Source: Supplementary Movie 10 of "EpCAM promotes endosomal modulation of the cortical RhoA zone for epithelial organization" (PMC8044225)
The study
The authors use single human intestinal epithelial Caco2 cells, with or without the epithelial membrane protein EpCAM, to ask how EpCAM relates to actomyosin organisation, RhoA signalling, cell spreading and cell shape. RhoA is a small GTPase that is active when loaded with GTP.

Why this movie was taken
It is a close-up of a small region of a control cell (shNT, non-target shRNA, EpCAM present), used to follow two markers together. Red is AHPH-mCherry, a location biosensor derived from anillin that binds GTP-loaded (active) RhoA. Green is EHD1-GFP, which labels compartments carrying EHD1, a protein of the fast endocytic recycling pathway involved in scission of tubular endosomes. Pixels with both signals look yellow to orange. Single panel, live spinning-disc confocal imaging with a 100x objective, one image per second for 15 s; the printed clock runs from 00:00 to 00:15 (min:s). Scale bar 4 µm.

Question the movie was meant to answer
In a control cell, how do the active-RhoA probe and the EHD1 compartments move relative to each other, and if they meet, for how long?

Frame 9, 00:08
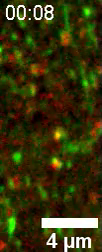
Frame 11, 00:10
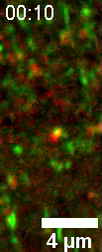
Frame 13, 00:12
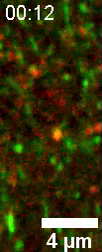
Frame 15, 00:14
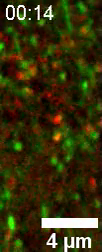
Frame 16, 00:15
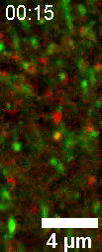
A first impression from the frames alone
The carrier and central body may exchange membrane: stretching, splitting and a small recoil. Seen: the AHPH carrier merges with the central body by 00:12, the joint body stretches at 00:13, and two bodies are apart at 00:14. The outgoing AHPH cluster looks smaller and less intense than the carrier did at 00:06 to 00:09. The body left behind is more AHPH-rich relative to EHD1 than at 00:06 to 00:09, and appears to shift about 0.2 µm away from the departing cluster between 00:12 and 00:14. Inference: stretching plus recoil would fit a membrane link pulled by a motor and then released, with some RhoA-bearing membrane left behind. A crossing of two unconnected bodies plus loss of focus would look similar.

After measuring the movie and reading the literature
RhoA carrier meets endosome without leaving cargo behind
In the one event filmed, a vesicle carrying the active-RhoA probe meets and parts from an endosome-like body without losing probe to it, the apparent stretch fits two overlapping moving spots, and the longer parent movie shows the vesicle staying close and overlapping the same body again.

What cannot be tested comes first: one focal plane, one frame per second and two markers cannot show fusion, depth or a thin tether. Everything below rests on one pair in one cell.

The first reader saw an active-RhoA (AHPH) carrier merge with an AHPH/EHD1 body, stretch it, split off smaller and leave it AHPH-enriched and recoiling. The meeting and parting are real. Exchange in that direction is not supported.

The close-up is a crop of Supplementary Movie 9, where the same spots are barely clipped and can be followed before and after.

Cargo: a carrier leaving RhoA-bearing membrane should lose AHPH and the body gain it. In the one complete contact the carrier changed +10% (CI 0 to +20%) and the body -17% (CI -21 to -14%). The body looks AHPH-rich only because EHD1 had been temporarily high just before contact; its AHPH/EHD1 ratio was 2.2 at the start of the clip, 1.3 before contact and 1.8 after. These numbers also count against a claim of no exchange at all: a small transfer from body to carrier fits them. I give that about 20%, because the body rose 32% earlier without this carrier, the carrier was brightening on approach, and combined signal dipped 13% during overlap.

Mechanics: two spots, one blurred by motion, fit the elongated frame better than one stretched body. The lasting shift is 0.09 µm against a usual two-second wander of 0.11 µm rms. A transient green displacement of about 0.29 µm is real in the fits but inside the maximum wander of 0.32 µm, and takes the body back to where it was.

Identity: away from other EHD1 spots the carrier is EHD1-negative before and after, and the body is EHD1-positive.

Aftermath: the carrier stays 0.9-2.7 µm away for about 20 s, then overlaps the body twice more, crossing sides. I first took this as notable. A comparison tempers it: 5 of 6 other neighbouring AHPH pairs also stayed within 2.75 µm for 17 s. Renewed overlap is seen; docking is untested. A weak red excess midway in some frames leaves a tether open.

The paper reports AHPH vesicles entering and leaving EHD1 compartments, pictures what looks like this event in Fig. 8e and counts contacts in Fig. 8f. Supplementary Figs 9 and 10 are static and Fig. 9 is a scheme. Kiss-and-run at EHD1-linked endosomes is known (PMC9359993). No independent repeat was found in three opened movies.

Conclusion: a known contact and exit, without AHPH deposition by the carrier (about 70% for contact with identities kept). What remains is a caution that this clip's 'exit' is followed by renewed overlap.

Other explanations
1. Reader's idea: fusion, AHPH left in the residual body, scission and recoil (about 5%). For: an elongated frame and a transient 0.2-0.3 µm displacement. Against: body lost AHPH, carrier did not shrink, ratio returned to its earlier value, lasting shift within wander.
2. Small AHPH transfer the other way, body to carrier (about 20%). For: -17% (CI -21 to -14) and +10% (CI 0 to +20). Against: the carrier was already brightening while approaching (2434-2908 at 13-14, about 4000 by 17); the body had risen 32% between indices 0-10 and 12-15 without this carrier, if it is the same body after its 1.9 µm jump; unrelated AHPH spots vary -22 to +30% over 10 s in a peak measure; later overlaps give -13% and +5%.
3. Sub-resolution tether or shared track (not separable from the best explanation). For: renewed overlap; red excess midway at some frames (+31 at index 25, +14 at 26, +17 to +37 at 51-53). Against: near zero or negative at most of 27-32; lingering is common.
4. Crossing at different depths: untestable in one plane.
5. Channel delay: green at the old position and red already moved at index 11, so colour offsets of moving bodies are unreliable. Sequential recording is inferred.

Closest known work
PMC8044225 (source, opened): same event, with entry, contact and exit reported and pictured. Left over: the intensity test, and the pair's renewed overlap after 15 s.
PMC9359993 (nearest other paper, opened, passages): FERARI-dependent kiss-and-run of Rab5 and Rab11 vesicles on SNX1 endosomes, and of Rab5 with EHD1 structures, in C. elegans and HeLa, with inferred cargo flow and residence in 4 or 7 s steps. Same: seconds-long visits to an EHD1-linked compartment. Differs: no RhoA, and genetics and cargo were examined.
PMC3091875 (opened, passages): fission of endosomal tubules triggers movement of the residual endosome; no incoming RhoA carrier.
PMC6281616, PMC4214196, PMC7511005 (abstracts only): EHD1 and endosome fission. PMC10511057 (abstract only): recycling endosomes approach and separate from early endosomes.

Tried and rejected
Movie 10 fits with clipped pixels: usable for position, weak for intensity in overlap. Drift as recoil: rejected; green is stable, and two red shifts of 1.6-1.7 px (frames 6-8) are not matched in green and precede contact. Bleaching: not tested cleanly; body AHPH is flat from 26 to 42. Lingering as a special bond: not supported by the neighbour-pair comparison (5 of 6; small sample). EHD1 fragmentation of the first spot crossed: no step at indices 18-21. Late green fits with sigma above 2.3 px were excluded. One-spot fits at 47 and 50 not used. Other contacts in Movie 9 were not measured one by one, so no contact-wide rate is claimed.

